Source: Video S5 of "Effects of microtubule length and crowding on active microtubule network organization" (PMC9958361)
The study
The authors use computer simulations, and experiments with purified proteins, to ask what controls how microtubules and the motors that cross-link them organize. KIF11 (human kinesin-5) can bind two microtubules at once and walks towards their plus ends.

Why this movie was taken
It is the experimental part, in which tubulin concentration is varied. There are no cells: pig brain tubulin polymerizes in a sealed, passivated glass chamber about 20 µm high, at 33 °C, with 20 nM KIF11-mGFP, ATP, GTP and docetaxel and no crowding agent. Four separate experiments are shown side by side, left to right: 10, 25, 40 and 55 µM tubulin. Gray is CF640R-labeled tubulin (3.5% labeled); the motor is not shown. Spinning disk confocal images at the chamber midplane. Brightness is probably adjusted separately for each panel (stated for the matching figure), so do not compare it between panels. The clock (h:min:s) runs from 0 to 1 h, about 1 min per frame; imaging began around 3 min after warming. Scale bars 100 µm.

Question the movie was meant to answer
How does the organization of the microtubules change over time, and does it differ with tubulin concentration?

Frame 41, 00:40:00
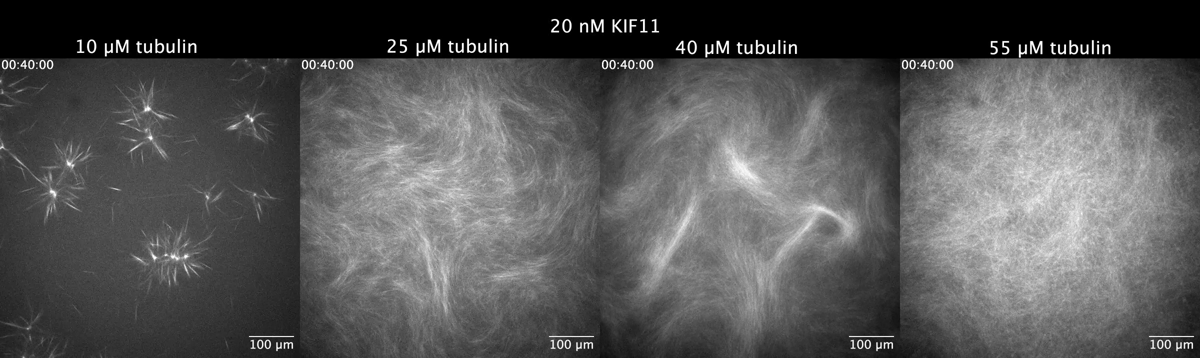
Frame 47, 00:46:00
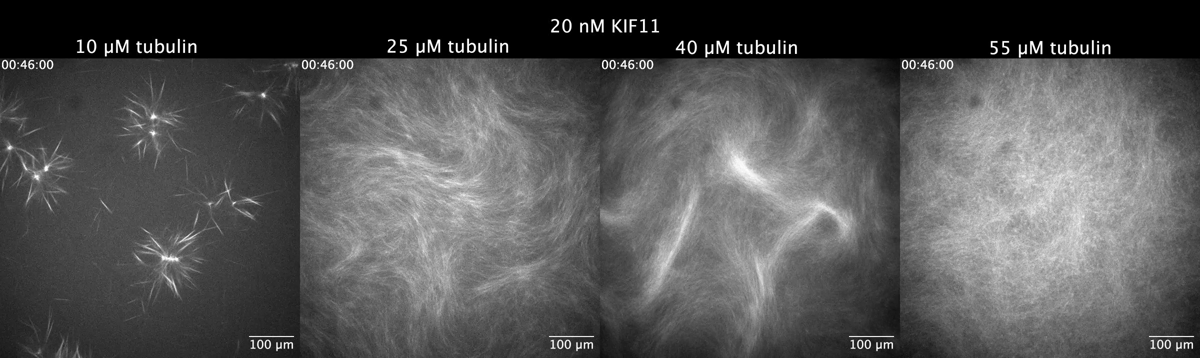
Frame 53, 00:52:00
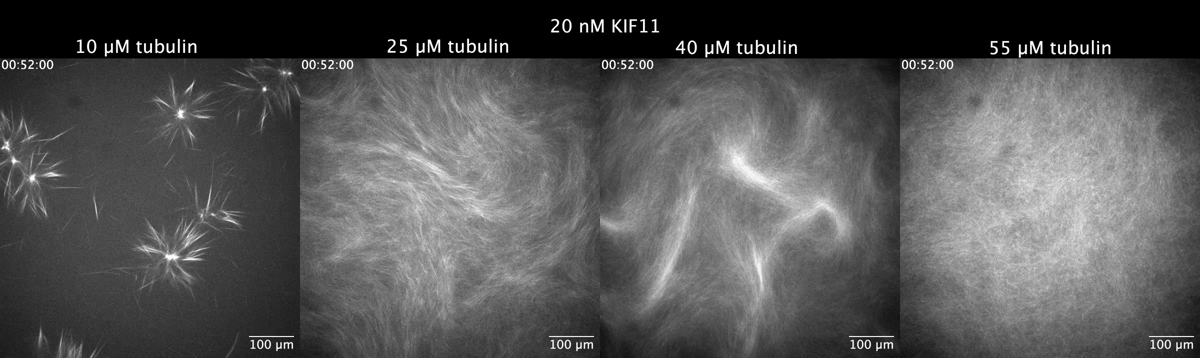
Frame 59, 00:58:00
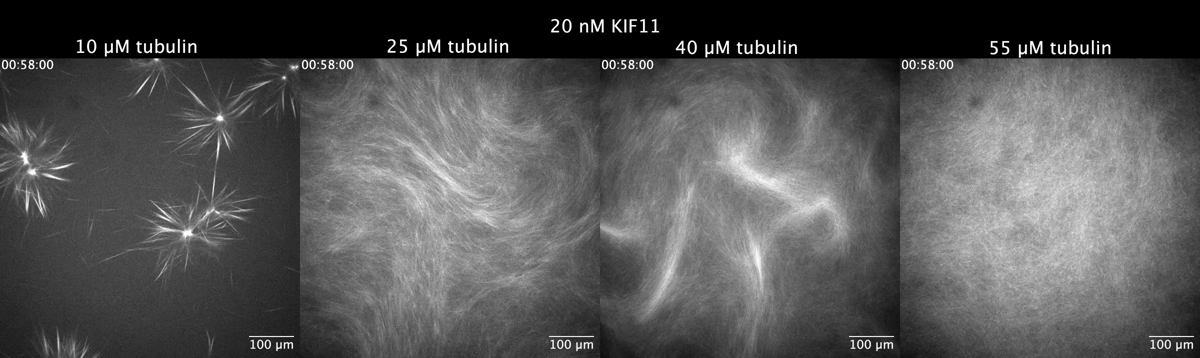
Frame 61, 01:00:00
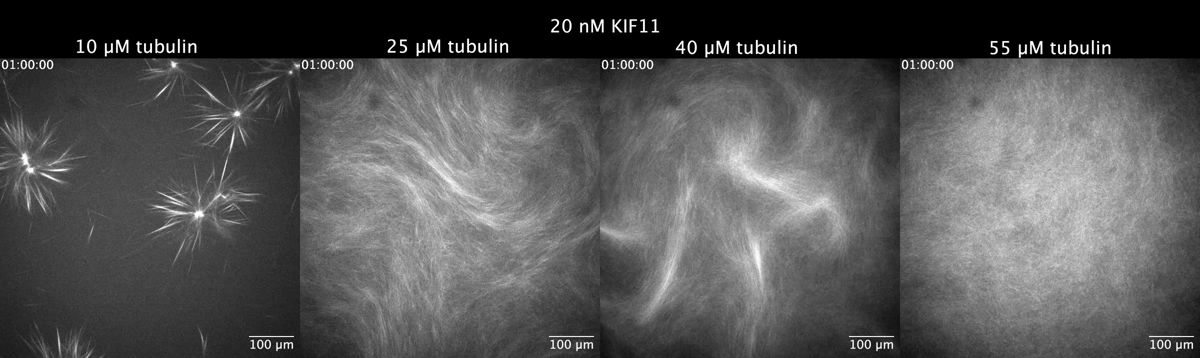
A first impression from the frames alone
Condensation seems to reverse in older bundles while a younger bundle in the same network keeps sharpening. Seen: the left and central bundles are brightest and most compact at about 40-46 min. By 56-60 min the left bundle looks wider and dimmer, and the central one is longer with a frayed, diffuse upper end. Over the same minutes the lower bundle goes from a loose fan to a sharp, bright needle, so global bleaching or a contrast change does not easily explain it. Inference: bundles may have a life cycle, in which KIF11 gathers and aligns microtubules, then slides the antiparallel ones apart so the bundle extends and thins. Polarity sorting that uses up antiparallel overlap, or loss of motors to free ends, could also do it. The notes describe these bundles as still condensing or holding, so this reversal is not explained there.

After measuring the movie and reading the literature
Active microtubule bundles loosen in parts, not whole
In one motor-driven microtubule network, neither of two bundles said to be coming apart lost its total signal over the last 15 minutes: one end of each faded and blurred while the other end brightened, and how early a bundle formed did not predict whether it would weaken.

Do bundles gathered by KIF11 come apart with age while a younger neighbour still sharpens? The ends of some do fade, but whole bundles do not, and age is not a supported reason.

The limits first. One 40 µM field exists, with no z-stack, motor image or polarity marker, so no cause can be tested. In-plane stretching explains little of the local brightness change, and a background line stretched much as the bundles did.

What is seen: the lower bundle condenses from a fan to a needle by about 52 min, then brightens without narrowing. The left bundle's upper end fades and blurs, but its lower half brightens and narrows to the end. That half slides into dimmer illumination; corrected, the bundle's peak rises throughout. The central bundle's upper-left end frays after about 46-49 min, while its other end more than doubles over frames 41-61. So 0 of 2 supposedly reversing bundles lose integrated signal after correction, and 1 of 2 loses peak brightness. An arch and its arm, which the reader left out, decline more clearly.

All three named bundles lengthen, the sharpening one fastest; the arch shortens. The whole 40 µM field stretches along its filaments and narrows across them, which the isotropic 55 µM field hardly does. This is what an extensile nematic should do, and is not a late stage of particular bundles.

Age was tested directly. A first census linked early formation with later loss, but the 55 µM panel gave nearly the same table. Splitting time at 45 min, 11 connected regions showed no tendency for older ones to weaken more; the trend was the opposite (rho -0.60, p = 0.052). Older points within a region may weaken more (positive in 9 of 11), but these points are not independent.

The 25 µM panel has a fan that rises and falls in a fixed box, yet tracking fails there, so this is a weak repeat.

I commit to ordinary remodelling of an extensile network, at 65%; sliding as the driver is inferred. Flow or tilt out of the midplane is the strongest rival for the fading ends. The source paper shows the field at one time and calls it an active nematic. The same laboratory had described repeated buckling, merging and sliding of such bundles in three dimensions and bundle extension. What remains new is a small measured example. A z-stack with polarity-marked tracers would decide the cause.

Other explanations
1. Left bundle only: uneven illumination plus motion outward makes it look dimmer. About 70% as a main part of the impression; for: checks. Against: even without correction the peak does not fall, and the upper-end fading lies in flat illumination (0.96), so it is real.
2. Vertical flow, tilt or splay out of the midplane in the 20 µm chamber. Raised after a check, since area change explains little of the intensity change. Steady fine texture speaks only against gross defocus. About 25% as main cause of the central and arch fading; likely contributor.
3. Age-set life cycle (overlap used up in older bundles). Tested in checks. A first census seemed to support it: among 140 ridge points, onset against later drop rho -0.68, with 62% of early and 0% of late points dropping by over 25%. But onset and drop are not independent there, and the 55 µM panel without bundles gives nearly the same table (65% and 0%, rho -0.42). When age is fixed before 45 min and change measured after it, 592 points give a weak rho 0.23, 11 connected regions give -0.60 (p = 0.052), the opposite direction, and 55 µM gives 0.06. Within regions rho is 0 to 0.90, positive in 9 of 11 (0.00 and -0.02 in the other two), so older points inside one region may weaken more; points are not independent. About 7%.
4. Motor loss to free ends: untestable, under 4%.
5. Bleaching, contrast change, ATP exhaustion: opposite trends in one panel, steady median; under 3%.

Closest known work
Nearest: PMC9388136 (passages opened). Same motor, similar chamber, 35 µM tubulin and 60 nM KIF11: sliding 'leads to repeated buckling, merging, and sliding of bundles in three dimensions'. Same kind of remodelling. What is left here is only a measured example in one field of opposite ends of a bundle changing in opposite directions.
PMC6198040 (passages opened): KIF11 bundles are extensile (growing length, separating bleach marks); at 10 µM tubulin contracting foci later 'dissolved' with network relaxation. Same extension and a gather-then-disperse sequence; differs by CAMSAP3-C and by being network-wide.
PMC9835929 (passages opened): kinesin-4 at 40 µM tubulin, splay and self-tearing; different motor, contractile outcome.
PMC11268426 (abstract only): extensile kinesin-14 bundles with depletant.
PMC9958361 (source, opened): extending and remixing bundles in simulation.

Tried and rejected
Whole-bundle reversal of the left bundle: not present under four flat-field variants. Extension as what marks older bundles, or bundles at all: rejected. Bundle age as predictor: the positive census did not survive the 55 µM comparison or a before/after split. My earlier use of tracked peak times at 25 µM is withdrawn: texture correlation there is 0.15 tracked, 0.06 untracked, and ridge correlation is worse tracked (0.15) than not (0.19), a check. Redistribution as a full account of intensity: only weakly supported. The dust-spot drift check failed and was not used. Early lower-bundle and some early central fits hit bounds; tracked lower-bundle middle and lower thirds gave unstable widths. Hand-seeded peak times in a check are illustrative only.

